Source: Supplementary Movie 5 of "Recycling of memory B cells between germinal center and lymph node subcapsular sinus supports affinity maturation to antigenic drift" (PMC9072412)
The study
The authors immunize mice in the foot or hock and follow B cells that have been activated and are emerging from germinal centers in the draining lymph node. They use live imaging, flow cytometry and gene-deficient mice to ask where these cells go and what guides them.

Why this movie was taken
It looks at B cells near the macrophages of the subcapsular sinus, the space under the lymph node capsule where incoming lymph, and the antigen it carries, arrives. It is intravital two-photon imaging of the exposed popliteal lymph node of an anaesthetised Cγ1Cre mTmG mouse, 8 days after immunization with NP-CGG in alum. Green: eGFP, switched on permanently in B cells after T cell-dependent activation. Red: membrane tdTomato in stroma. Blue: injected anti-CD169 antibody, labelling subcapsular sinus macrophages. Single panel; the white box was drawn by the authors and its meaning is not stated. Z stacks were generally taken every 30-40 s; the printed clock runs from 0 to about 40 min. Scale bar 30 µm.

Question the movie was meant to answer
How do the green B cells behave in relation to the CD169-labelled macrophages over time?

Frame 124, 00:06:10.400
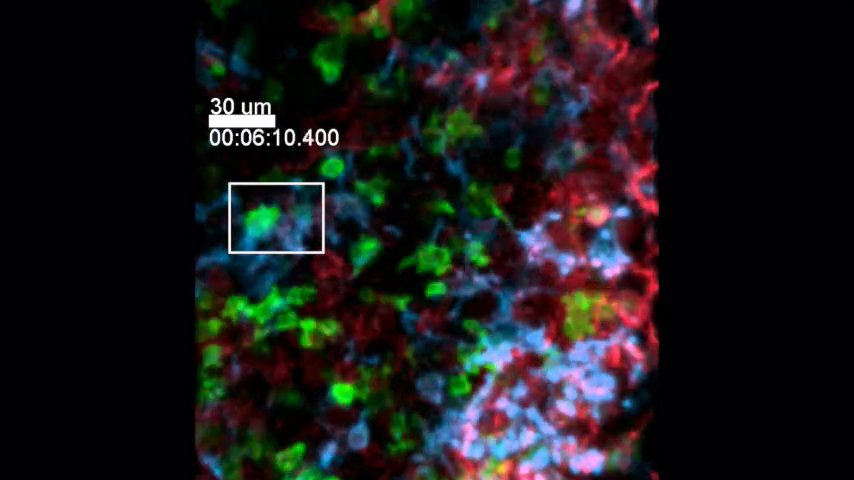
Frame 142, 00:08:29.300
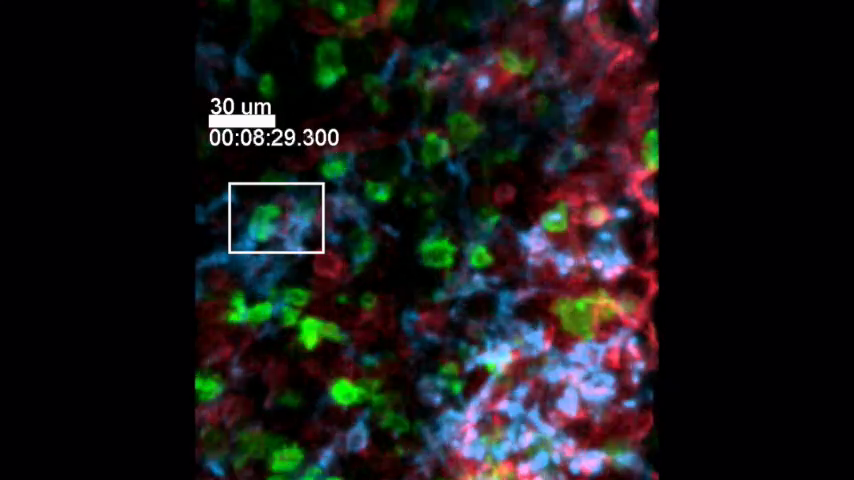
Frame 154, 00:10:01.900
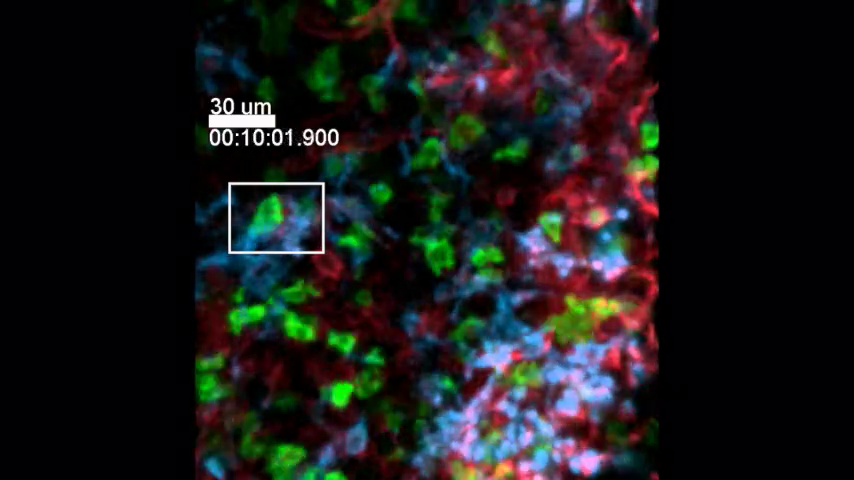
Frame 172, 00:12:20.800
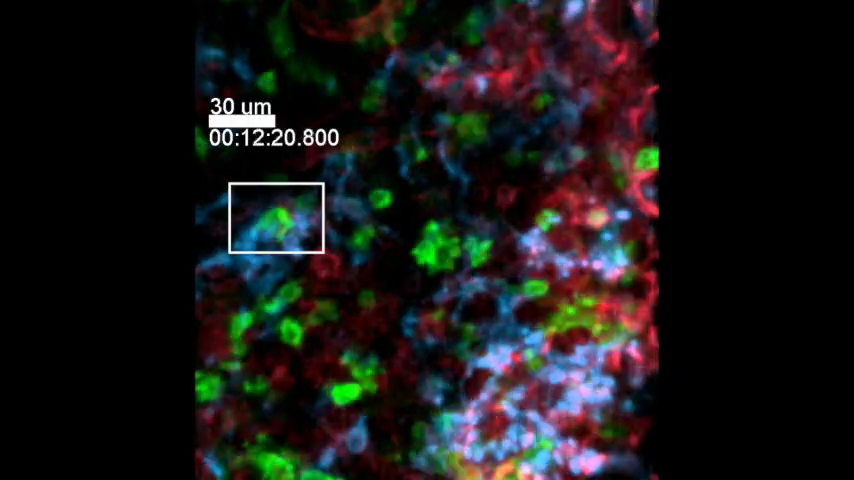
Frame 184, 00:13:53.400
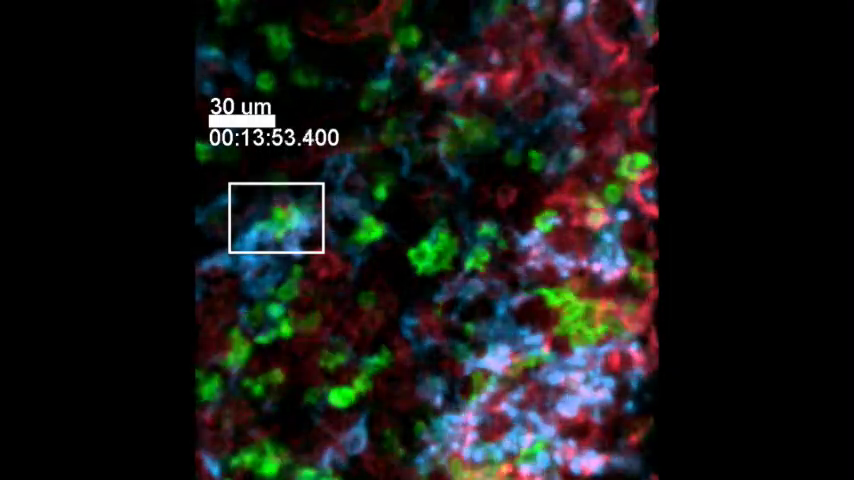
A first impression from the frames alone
Macrophage signal strengthens below the box before B cells fill the same place. Seen: a fuzzy CD169-positive area under the box becomes clear by about 5:24 and is strong by 8:29-13:53, when it holds little eGFP signal. B cells that lay in a row farther below are then found along it from about 14-16 minutes, and bright outlines pack it by 27:46-28:33. Inference: macrophage process extension or arrival may come first and organise the B cell gathering, rather than B cells drawing in the macrophage. A local rise of this structure into the imaged depth could give the same order.

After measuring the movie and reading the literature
Macrophage patch brightens; B cells came earlier
At one spot in a mouse lymph node a macrophage patch brightens before B cells crowd onto it, but some B cells already overlapped it at the start and the tissue was drifting, so the movie does not show that macrophages lead.

Two tests that would decide this are missing: full z stacks, which the rendered movie does not contain, and CD169 measured in a window that follows the strand, which I had no calls left to run. The whole finding is one site in one recording.

The first reader saw a CD169-positive area under the box strengthen while almost empty of B cells, then fill. That brightening is in the pixels. CD169 climbs from 56 to about 97 over 14 min, and in 12 of 12 time points between 5.4 and 13.9 min no pixel shows strong GFP; GFP then reaches 120. Pixels free of GFP at the start brighten too.

The claimed order starts too late. In 7 of 7 time points from 0 to 4.6 min, strong GFP covers 12-51% of the same window, at least two cells by eye. They go and B cells return ten minutes later. This early occupancy is smaller than the later one, is overlap in projection, and is partly favoured by the window lying nearer the lower B cell row before the strand moved. The strand is present from the first time point. Movie 7 contains a second rendering of the same recording, matched at 0.906, and shows the same sequence; it is not a replicate.

The tissue moves. CD169 structures shift down in 7 of 7 regions by 1.4-3.2 um by 14 min; red stroma agrees in 4 of 7. I infer, at about 60%, that drift carries the strand further into the displayed depth. Several measurements speak against drift alone: the site rises 58% by 8 min in Movie 7 while upper-left CD169 is flat and the dense lower-right field does not yet fall, the mid strand is flat, and the strand becomes more compact. A real local change of macrophage shape therefore remains possible, about 35% over all versions.

That macrophages lead is a further step. Elsewhere in the field CD169 gain correlates weakly with later GFP gain (0.06-0.21), although high-gain tiles later gained somewhat more GFP (7.5 against 1.6). Cause is untested.

The source uses this field for prolonged B cell-macrophage contact; Suppl Fig 7 shows the same box, with the CD169 rise visible but unmentioned. Memory B cells scanning and clustering at these macrophages is known (PMC6105623), and their processes are described as relatively static (PMC3365896). What is left as new is an unreplicated, drift-confounded rise at one site. I score it low.

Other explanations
1) Real local macrophage consolidation, not causing the gathering: about 22%. For: points a-c above. Against: movement of CD169 in 7 of 7 regions; no z data.
2) Macrophage extension or arrival recruits B cells (first reader): about 8%. For: CD169 rise precedes the larger second gathering by about 8-10 min; lagged r=0.88 (one site, slow trends); high-gain tiles later gain slightly more GFP. Against: GFP in the window at 7 of 7 early time points; tile correlation is weak (0.06 non-site, 0.11 strand, 0.21 left strand); a paper I opened calls SCS macrophage processes relatively static.
3) First B cell visit provokes the macrophage change: about 5%. Order fits, n=1, same drift.
4) Green bleed-through or uncovering by departing cells as the whole cause: about 5%. Against: rise in GFP-free pixels and through the GFP-empty period.

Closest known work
Nearest: PMC6105623 (passages opened): about 80% of memory B cells lie near CD169+ SCS macrophages, slow there and scan them, and cluster after recall. Same: B cells visiting and gathering at these macrophages. Differs: memory/recall setting; no preceding macrophage change in the passages read.
PMC9072412 (source, passages and figures opened): same recording; prolonged contact, no CD169 time course.
PMC3365896 (passages opened): SCS macrophage processes relatively static; CXCR6-high lymphocytes cluster near them in 4 of 10 movies; innate-like cells, explants.
PMC7614509 (abstract only): non-migratory follicular macrophages use processes to catch dead cell fragments.
Left as new: only an unreplicated local CD169 rise at one site, confounded by drift.

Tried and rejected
Bleed-through and uncovering as whole cause (the fixed 675-pixel mask is not checked for GFP later). Lead-lag: CD169 leading by 9 min gives r=0.88 in the 0-28 min window, uninformative for one site with slow trends. Tile prediction: weak correlations, though high-gain tiles later gained somewhat more GFP (7.5 against 1.6). Phase correlation near the box returned zero because the static white box dominated; replaced by template matching. The shift-sensitivity test in a check was clipped at the box edge and is not used. Drift-corrected window: not run.

